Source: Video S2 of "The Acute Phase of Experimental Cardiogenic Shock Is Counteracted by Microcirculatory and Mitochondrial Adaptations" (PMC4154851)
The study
The authors inject 50 µm polystyrene microspheres into the left coronary artery of anaesthetised, ventilated pigs to cause left ventricular failure and cardiogenic shock, without drug treatment of the shock. They follow haemodynamics, organ metabolism, small-vessel blood flow and mitochondrial respiration for 10 hours or more.

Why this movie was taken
It gives example recordings of the microcirculation under the tongue from a pilot experiment, at baseline, during cardiogenic shock and after high-dose arginine-vasopressin. Imaging is label-free, greyscale sidestream darkfield video with a 5x objective; blood-filled vessels appear dark on a lighter tissue background. The paper counts vessels under 20 µm in diameter as small. The three conditions are probably shown one after another, in that order, and the fields of view may differ; the first and last frames carry no labels, so where each condition starts is unsure. No scale bar or clock is seen in those frames, and the playback speed is not stated.

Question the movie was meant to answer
What do the sublingual vessels and the blood flow in them look like in each of the three conditions, and do they differ?

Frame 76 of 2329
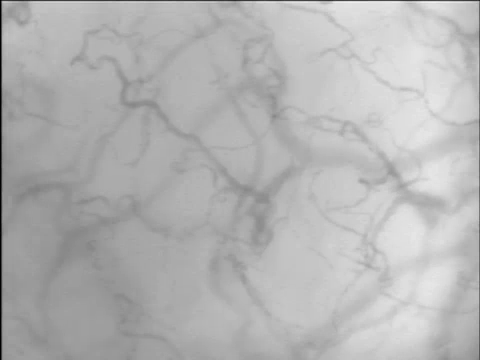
The mucosa under the pig's tongue is fed by arterioles that open into narrow capillaries, where red cells pass nearly in single file and give up oxygen, before venules collect the blood. Haemoglobin's light absorption makes the contrast, so a vessel shows only where it holds red cells, and its wall and plasma stay invisible. Flow depends on the pressure the left ventricle generates and on the tone of arteriolar smooth muscle. The experiment probes both: coronary microspheres weaken the pump, and vasopressin, known to act through V1a receptors, constricts the resistance vessels.

Here the network is well filled with red cells. Thin, winding capillaries and small loops lie in sharp focus near the surface and join thicker trunks, probably collecting venules, while broad, blurred vessels run deeper. The larger columns look continuous, without obvious empty stretches. Some fine vessels fade out, either because they dive out of focus or because plasma gaps interrupt their red cells.

The opening card names this recording baseline. Filling shows that red cells are present, not that they move: stagnant blood could look much the same, so flow must be judged from later frames.

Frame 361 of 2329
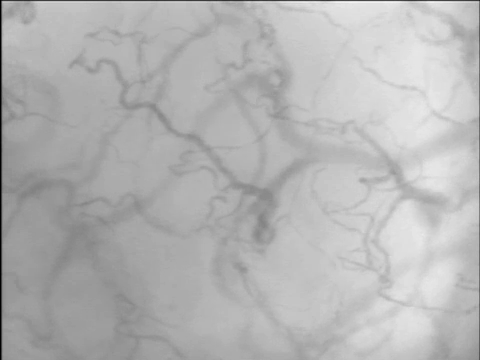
Red cells stream through the baseline capillaries, and plasma gaps travelling between them show the flow directly. In the long capillary above the branched trunk the column stays dark and continuous until about frame 265; then a gap enters at its inner end and runs along the vessel toward the edge of the field, covering most of its length within about 50 frames. The column closes behind it.

Elsewhere the gaps are shorter and come and go too fast to follow. The small capillary ring beside the branched trunk stays visible for nearly the whole interval, looks faint at the end, and has therefore not closed. The fine arms of the superficial loop also lose and regain short pieces. The collecting trunks stay filled and keep about the same width.

Because the capillaries refill, the vessels have not vanished: plasma has briefly replaced red cells. Uneven red-cell partitioning at branch points is the likely cause, perhaps with arteriolar vasomotion. Such gaps belong to normal perfusion, so a single pale capillary in one frame says little about failing supply.

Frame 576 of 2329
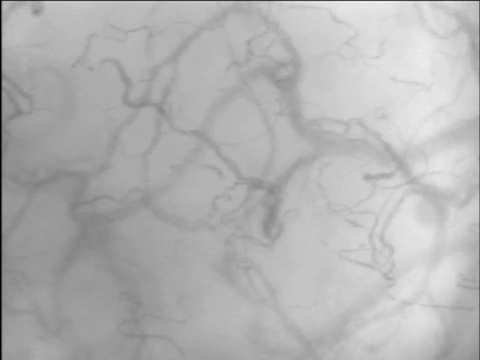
A plasma-rich stream now takes over one baseline capillary, while red cells keep passing fast through its neighbours. In the long capillary above the branched trunk a pale front enters at about frame 365 and sweeps toward the edge of the field within about 30 frames. From then on only short, widely spaced red-cell columns pass, to the end of the recording. The capillary stays open, so an upstream branch point is probably sending most red cells elsewhere. The capillary ring near the trunk stays visible apart from momentary gaps. In the long superficial vessel faint streaks creep along more slowly, about one vessel width in 20 frames; they could be a slow stream or leucocytes rolling on the wall.

The whole field brightens and darkens about every 16 frames, probably because each heartbeat changes the blood content of the mucosa.

After about frame 510 the fine vessels lose contrast, the superficial vessel looks thinner and its end loop breaks up, while deeper vessels near it sharpen. The tissue has probably shifted in focus, so these late changes need not mean constriction. The larger trunks keep their layout and roughly their width.

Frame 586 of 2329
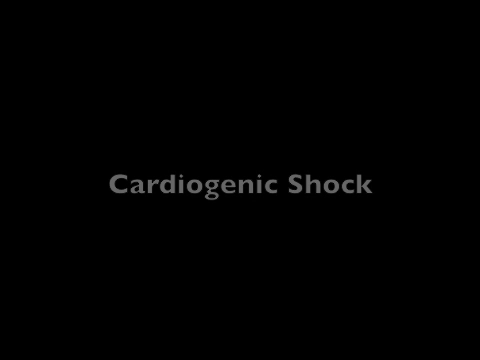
The pig's circulation now passes from its intact state to cardiogenic shock, but no vessels are visible here: a title card naming the condition replaces the tissue. The late focus shift and the moving capillary gaps described before belong to a circulation not yet in shock, and they set the normal variation against which shock must be judged.

Between the two recordings, microspheres lodged in small coronary vessels, making heart muscle ischaemic and weakening the left ventricle. In cardiogenic shock generally, lower cardiac output and arterial pressure, with rising venous pressure, reduce the driving pressure across capillaries, while sympathetic nerves, angiotensin and the body's own vasopressin constrict arterioles. Red cells would then probably move slowly, intermittently or not at all, and some capillaries might hold only plasma. Whether the sublingual vessels do this remains to be seen.

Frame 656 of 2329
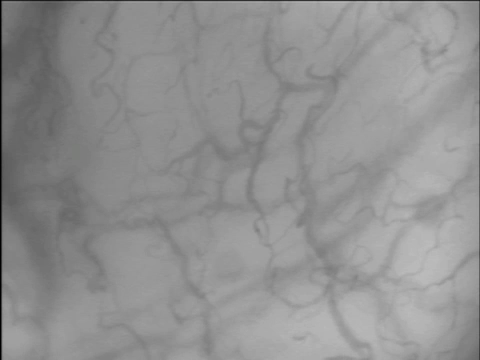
In cardiogenic shock the sublingual mucosa still holds a branching network full of red cells. Fine winding capillaries, small loops and a capillary arcade join wider, mostly continuous trunks, with blurred vessels beneath. A few short, isolated pieces could be plasma gaps or capillaries rising briefly into focus, as at baseline.

I had suggested that some capillaries might hold only plasma; this first view shows no widespread emptying, though capillaries without red cells would be invisible. Filling can persist in a failing circulation because capillaries have no muscle of their own to close them, and raised venous pressure may help keep them distended. Either preserved perfusion or slow, stagnant blood would fit, so only later frames can show whether the red cells move.

The field appears to differ from baseline, which rules out vessel-by-vessel comparison of width or density. The field is also more dimly lit, so pale columns need not mean diluted blood.

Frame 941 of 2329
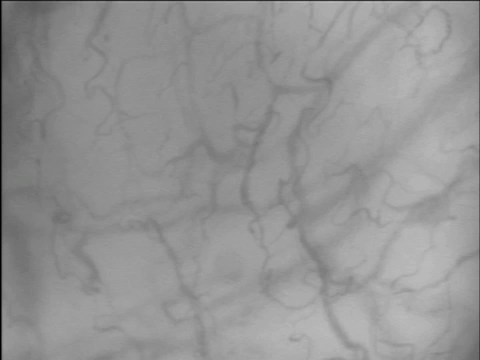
Red cells still run fast through many capillaries in shock. In several of them short plasma gaps open and close between views only four frames apart, too quickly to follow, and the columns refill each time. The superficial capillary ring alternates in this way: it is nearly complete at about 721, reduced to a few pieces at 737, complete again at about 801 and patchy once more before the end, so it does not fill for good. A short side loop and a curved capillary near the forked trunk gain and lose pieces too.

This makes standstill in these branches very unlikely, and the network shows no progressive emptying. The wider trunks keep their layout, near-constant width and continuous columns, although faint streaks in the forked trunk creep along at only about one vessel width in 27 frames, from either a slow stream or rolling leucocytes.

The field brightens and darkens about every 11 frames, against about 16 at baseline. If both clips play at the same rate, the heart beats about 1.4 times faster, the usual sympathetic answer to a smaller stroke volume. A brief blur near 729 comes with a probe movement and is not a perfusion change.

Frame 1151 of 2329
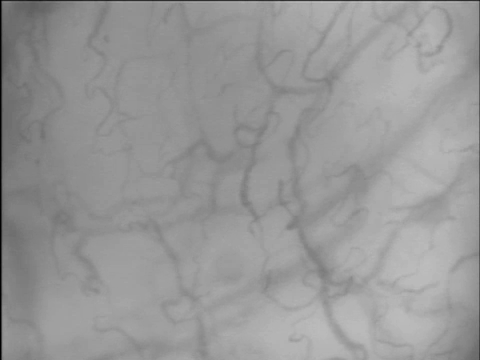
Shock capillaries keep passing short plasma gaps, and no lasting loss develops up to the end of this recording. Beside the blurred deep vessel, the linking piece of the winding capillary empties seven times in this stretch, each time refilling within about eight frames when the recording continues long enough to show it. The longer vessel below it opens similar gaps four times. In the last view both gaps happen to coincide, yet both columns were filled a few frames before.

Earlier gaps in the two vessels came at different times, so a shared upstream arteriole closing is not needed to explain this one: two independent gap trains would meet by chance about that often. Nearby capillaries and the main trunk stay visible, so plasma passing through, not a focus shift, makes the gaps.

Elsewhere a small loop by the trunk fills, the superficial ring is nearly complete in many views, and the network as a whole remains about as full as at the start. Capillary supply is therefore brisk and slightly uneven rather than failing, at least in this field.

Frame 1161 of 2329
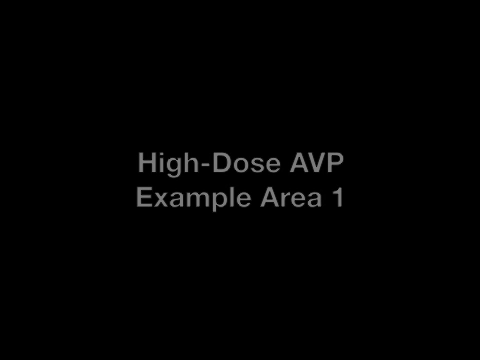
The pig's circulation now passes to its third state, high-dose arginine-vasopressin, but a title card replaces the tissue, so no vascular response is visible yet. The brief capillary gaps just before belonged to the shock recording, whose network was still largely filled with red cells when it ended.

Vasopressin binds V1a receptors on arteriolar smooth muscle, and the resulting calcium rise makes the muscle contract. Because resistance rises steeply as a vessel's radius falls, strong constriction could starve the capillaries downstream, although a higher arterial pressure could partly offset this. In hamster skin, vasopressin roughly halved the diameter of the feeding arterioles and cut their flow by about 80% although arterial pressure rose (PMC1550934). I would expect slower or stopped red cells, or capillaries holding only plasma and so invisible, while venules may stay filled with little flow.

"Area 1" suggests that more than one field follows, perhaps because the response varies between sites. The card does not say whether the pig was still in shock when vasopressin was given.

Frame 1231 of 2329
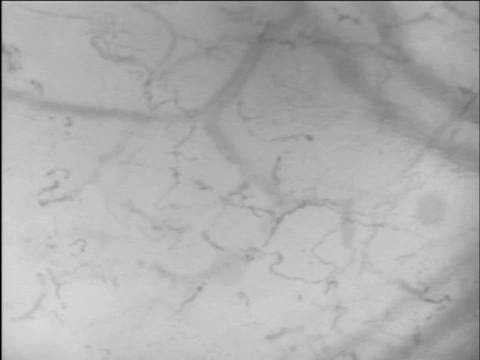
Under high-dose vasopressin, red cells occupy many capillaries only in short, separate pieces, while the branched trunk and the broad, deep vessels remain filled. Beaded fragments, hooks and partial loops are scattered through the mucosa, especially away from the trunk. Some paths persist: a winding capillary and the branching vessel beside the trunk's end still hold fairly continuous columns.

This fits my expectation of plasma-filled capillaries beside filled venules. Constricted arterioles probably admit fewer red cells, leaving plasma gaps, but no constricting arteriole can be identified. Venules, as low-pressure reservoirs, could stay full even with little flow.

The fragments seem more widespread than in shock, but this appears to be a different field and so no vessel-by-vessel loss is shown. Capillaries dipping out of focus or probe pressure could add to the effect. Later frames must show whether these fragments shift, as red cells did earlier, or stay fixed, which would suggest stagnation.

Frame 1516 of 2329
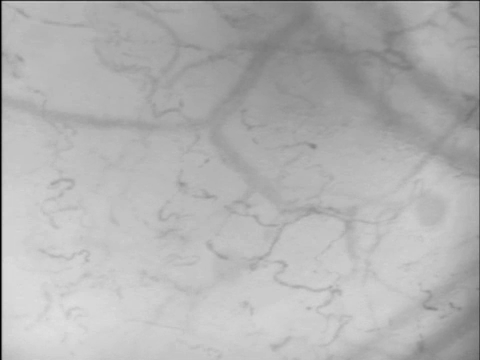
Under high-dose vasopressin, red cells move at very different speeds in neighbouring capillaries, and many are now slow enough to follow. In the winding capillary beyond the trunk's end, successive columns and plasma gaps run steadily, covering the width of the oblique trunk limb in about 5 frames. In the loops farther from the trunk, single columns creep, needing about 20 to 75 frames for the same distance. Below the left limb of the trunk, capillary pieces join into a longer column midway, then break up again, and at the end a long plasma gap passes through.

The blob-ended fragment and the hook beside the trunk stay in place and hardly change in darkness, which fits trapped cells, although a capillary turning toward the viewer could look the same. A vertical capillary piece near the trunk's end disappears within the first few views.

Constricted arterioles probably deliver red cells slowly and intermittently, so perfusion is patchy. The trunks keep their width and blood. The field pulses about every 30 frames, roughly half the baseline rate if playback is unchanged, which suggests a slowed heart; in hamsters, vasopressin raised arterial pressure and slowed the heart (PMC1550934).

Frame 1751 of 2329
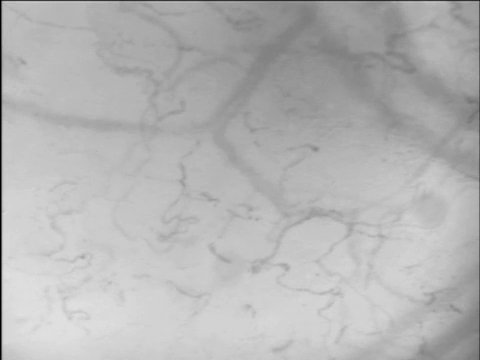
Under vasopressin, slow red-cell trains still enter some capillaries while neighbours lose theirs, so local supply keeps switching. Below the left limb of the trunk, separate capillary pieces join into a winding column that persists for much of the interval. A side branch then fills beside it and disappears, the column pales, and at the end it is partly refilled and reaches toward the lower loops. In the outlying loops, columns still creep at less than one capillary width per few frames, whereas gaps cross the winding capillary beyond the trunk's end several times faster.

Meanwhile, the capillary joining the branching vessel at the trunk's end breaks into dots and loses its connection, and a fine branch on the other side of the arch becomes a longer column. These opposite changes among neighbours favour uneven red-cell delivery over simple defocus, probably through constricted arterioles that admit cells intermittently.

The hook and blob stay put, but the blob's curved tail becomes clearer, which weakens the case that its cells are trapped. The trunks remain filled and as wide as before, although the left limb has paled, so filling alone does not show that their flow is preserved.

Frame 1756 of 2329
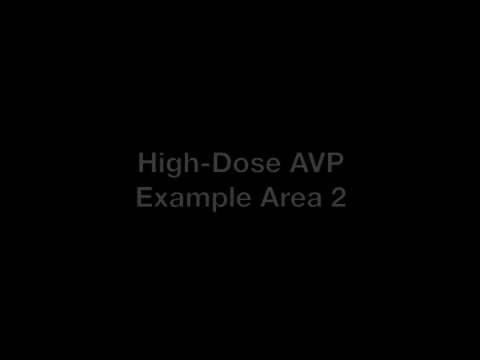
The pig remains under high-dose vasopressin, but no vessels are visible: a title card announces a second example area, so the card, not loss of blood, ends the view. It confirms my guess that another field would follow, and that the patchy capillary filling just described belongs wholly to the first area.

A second site is a useful test of what vasopressin does. The circulating hormone reaches every arteriole of the mucosa, but V1a receptor density, resting tone and local dilators such as nitric oxide can differ between arterioles, so constriction and red-cell supply may vary over short distances. If the fragmented capillaries reflect a general response, they should recur here beside filled trunks; a well-filled network would instead point to local differences, or to probe pressure or focus in the first field. Both are chosen examples, so even agreement would not show how common the pattern is.

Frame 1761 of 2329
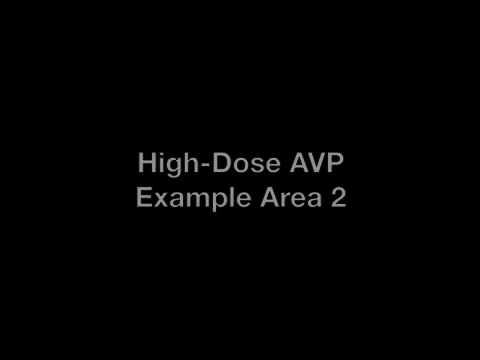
The mucosal circulation stays out of view: the card for the second vasopressin area has only become easier to read, so these frames add nothing about how the vessels respond. The break in the recording also hides how long after the first area this one was filmed. Vasopressin has a plasma half-life of only about 5 to 15 minutes (PMC6975768), so the level of V1a-driven constriction in the second field depends on whether the drug was still being given, which the card does not say. Any difference between the two areas could therefore reflect time as well as place.

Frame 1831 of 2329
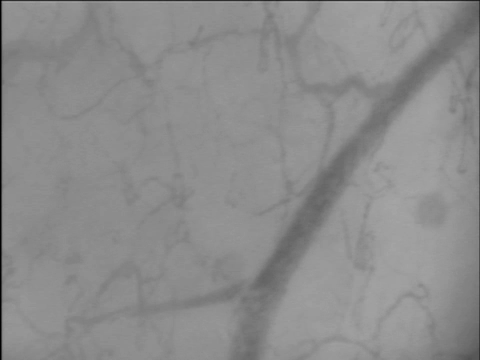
Under high-dose vasopressin, this second mucosal area again combines well-filled large vessels with thin, interrupted capillaries, so the pattern in the first area was probably not confined to one site. A broad trunk, probably a collecting venule, holds red cells along its length, as do its larger side branches. Beside it, one capillary contains a beaded row of red cells, and others appear only as hooks or partial loops. Some longer paths remain filled, including the vessel arching away from the trunk, so red-cell loss is not uniform.

Where the lower branch meets the trunk, a pale cleft separates their columns, and the trunk beyond looks paler and mottled. Streams rich in plasma or clumped red cells, as slow venules can show, might produce this, but so could depth or a crossing vessel.

Reduced arteriolar delivery fits, but faint capillaries may lie out of focus, and one view cannot show whether the blood moves.

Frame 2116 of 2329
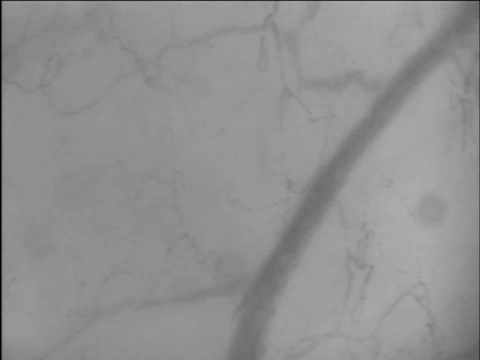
Under high-dose vasopressin, capillary flow in this area slows, stalls and in one vessel turns back, while the trunk keeps flowing. In the long capillary beside the trunk, red cells can be followed away from its upper end at about one trunk width in 50 frames; from about frame 2000 they slow to a halt midway. Just before the end, near 2100, those above that point retreat toward the upper end while those below move on. Opposite motion in one vessel rules out tissue drift. Across the trunk, a creeping column stops at about 2030 and is still halted when the interval ends, among beads and loops.

Other paths change by redistribution: the branch linking the winding tributary to the trunk pales early, and a red-cell front advances through the fine capillary nearby, which stays filled. The network in the middle of the mucosa thins.

Constricted arterioles would explain this, because so little pressure is left across some capillaries that small shifts between neighbours stop or reverse flow, though no arteriole can be identified. In the trunk, the grain of red cells streams past the junction, covering the trunk's width in roughly 5 to 11 frames. Its mottling persists as moving grain, and its width holds.

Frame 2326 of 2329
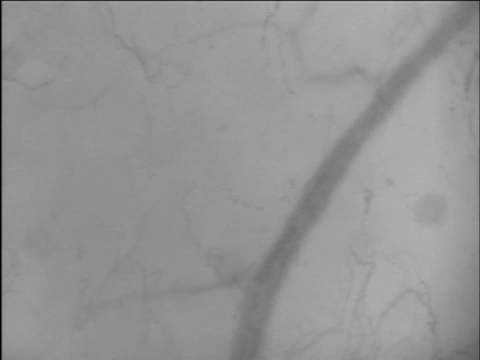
Under high-dose vasopressin, this area loses red cells from its capillaries while slow and reversed flow continues and the trunk keeps streaming. Of the paths that held red cells during this recording, about four fifths are filled at the start of the interval and under three fifths at the end. In the long capillary beside the trunk, cells keep moving back toward its upper end as the column thins, and cells in its lower stretch go the other way. Across the trunk, the halted column restarts near frame 2140 and creeps on. The far loop on the arching vessel fades early, the hooked capillary near the trunk shortens, and the paired limbs above it lose most of one side, yet a small hook fills beside the lower branch and stays.

Such opposite changes favour uneven delivery, probably through constricted arterioles. The field also brightens slightly and all vessels lose some contrast, so focus or probe pressure adds to the losses. The trunk pales a little but keeps its width and its moving grain, so it shows no clear constriction.

Overall, baseline and shock networks looked well filled with mostly fast capillary flow, whereas both vasopressin areas held slow, fragmented columns. Different fields and chosen examples limit that comparison.

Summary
Arterioles under the pig's tongue set how much blood enters the capillaries, and venules collect it. The heart supplies the driving pressure, and arteriolar muscle tone distributes the flow. Only red cells are visible, so a capillary holding plasma alone disappears. Times are frame numbers, because playback speed is unknown.

At baseline (frames 76–576), red cells filled a branching network; plasma gaps ran along capillaries, and one capillary turned plasma-rich after about 365. In cardiogenic shock (656–1151), another field stayed well filled, with gaps too quick to follow and no lasting loss. Under high-dose vasopressin, the first area (1231–1751) held many short columns, some fast, some creeping and some fixed. In the second area (1831–2326) capillary columns crept, stalled and in one vessel reversed, and filling fell late, while the trunk kept streaming. Vasopressin is known to constrict arterioles and cut their flow (hamster skin, PMC1550934), which probably reduced red-cell delivery here, but no arteriole was seen constricting.

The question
The movie answers the question fairly well for its example fields. Baseline (frame 76) and shock (656) both show well-filled, connected networks, with no clear difference that different fields could not explain. Both vasopressin areas (1231, 2326) show sparse, broken capillary columns beside filled larger vessels.

Flow differs in the same way. At baseline and in shock the red-cell pattern in most thin vessels was replaced within about four frames; under vasopressin it often survived, and columns could be followed at well under one capillary width per frame. Flow was therefore slow and uneven rather than absent. Modest slowing in shock cannot be excluded, because fast flow outruns views taken every four frames. Different fields, focus and the choice of examples limit the comparison, and the cards do not say whether shock persisted during vasopressin.

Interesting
1. In the second vasopressin area, red cells in the long capillary beside the trunk slowed, halted and then moved backward above a midpoint (about 2000–2100), while a column across the trunk stood still from about 2030 to 2140. Pressure differences between capillary branch points had probably almost vanished, so small arteriolar changes could stop or reverse flow. Confidence is high for the motion, moderate for the cause. Arteriolar diameters recorded with red-cell velocity, before and after a V1a blocker, would test this.

2. The whole field pulsed about every 16 frames at baseline, 11 in shock and 30 in the first vasopressin area, with only a weak pulse, about every 25, in the second. If all clips play at one rate, the heart sped up in shock and slowed under vasopressin, perhaps by baroreflex. Confidence is moderate, because the pulse is inferred from brightness. A simultaneous ECG and arterial pressure trace would settle it.

3. In the first vasopressin area, a hook and a blob-ended fragment stayed put while nearby columns moved (1231–1751). They could be trapped cells or steady flow through a capillary turning toward the viewer. Confidence is low, since the blob's tail changed. Depth scans with labelled red cells would separate these.

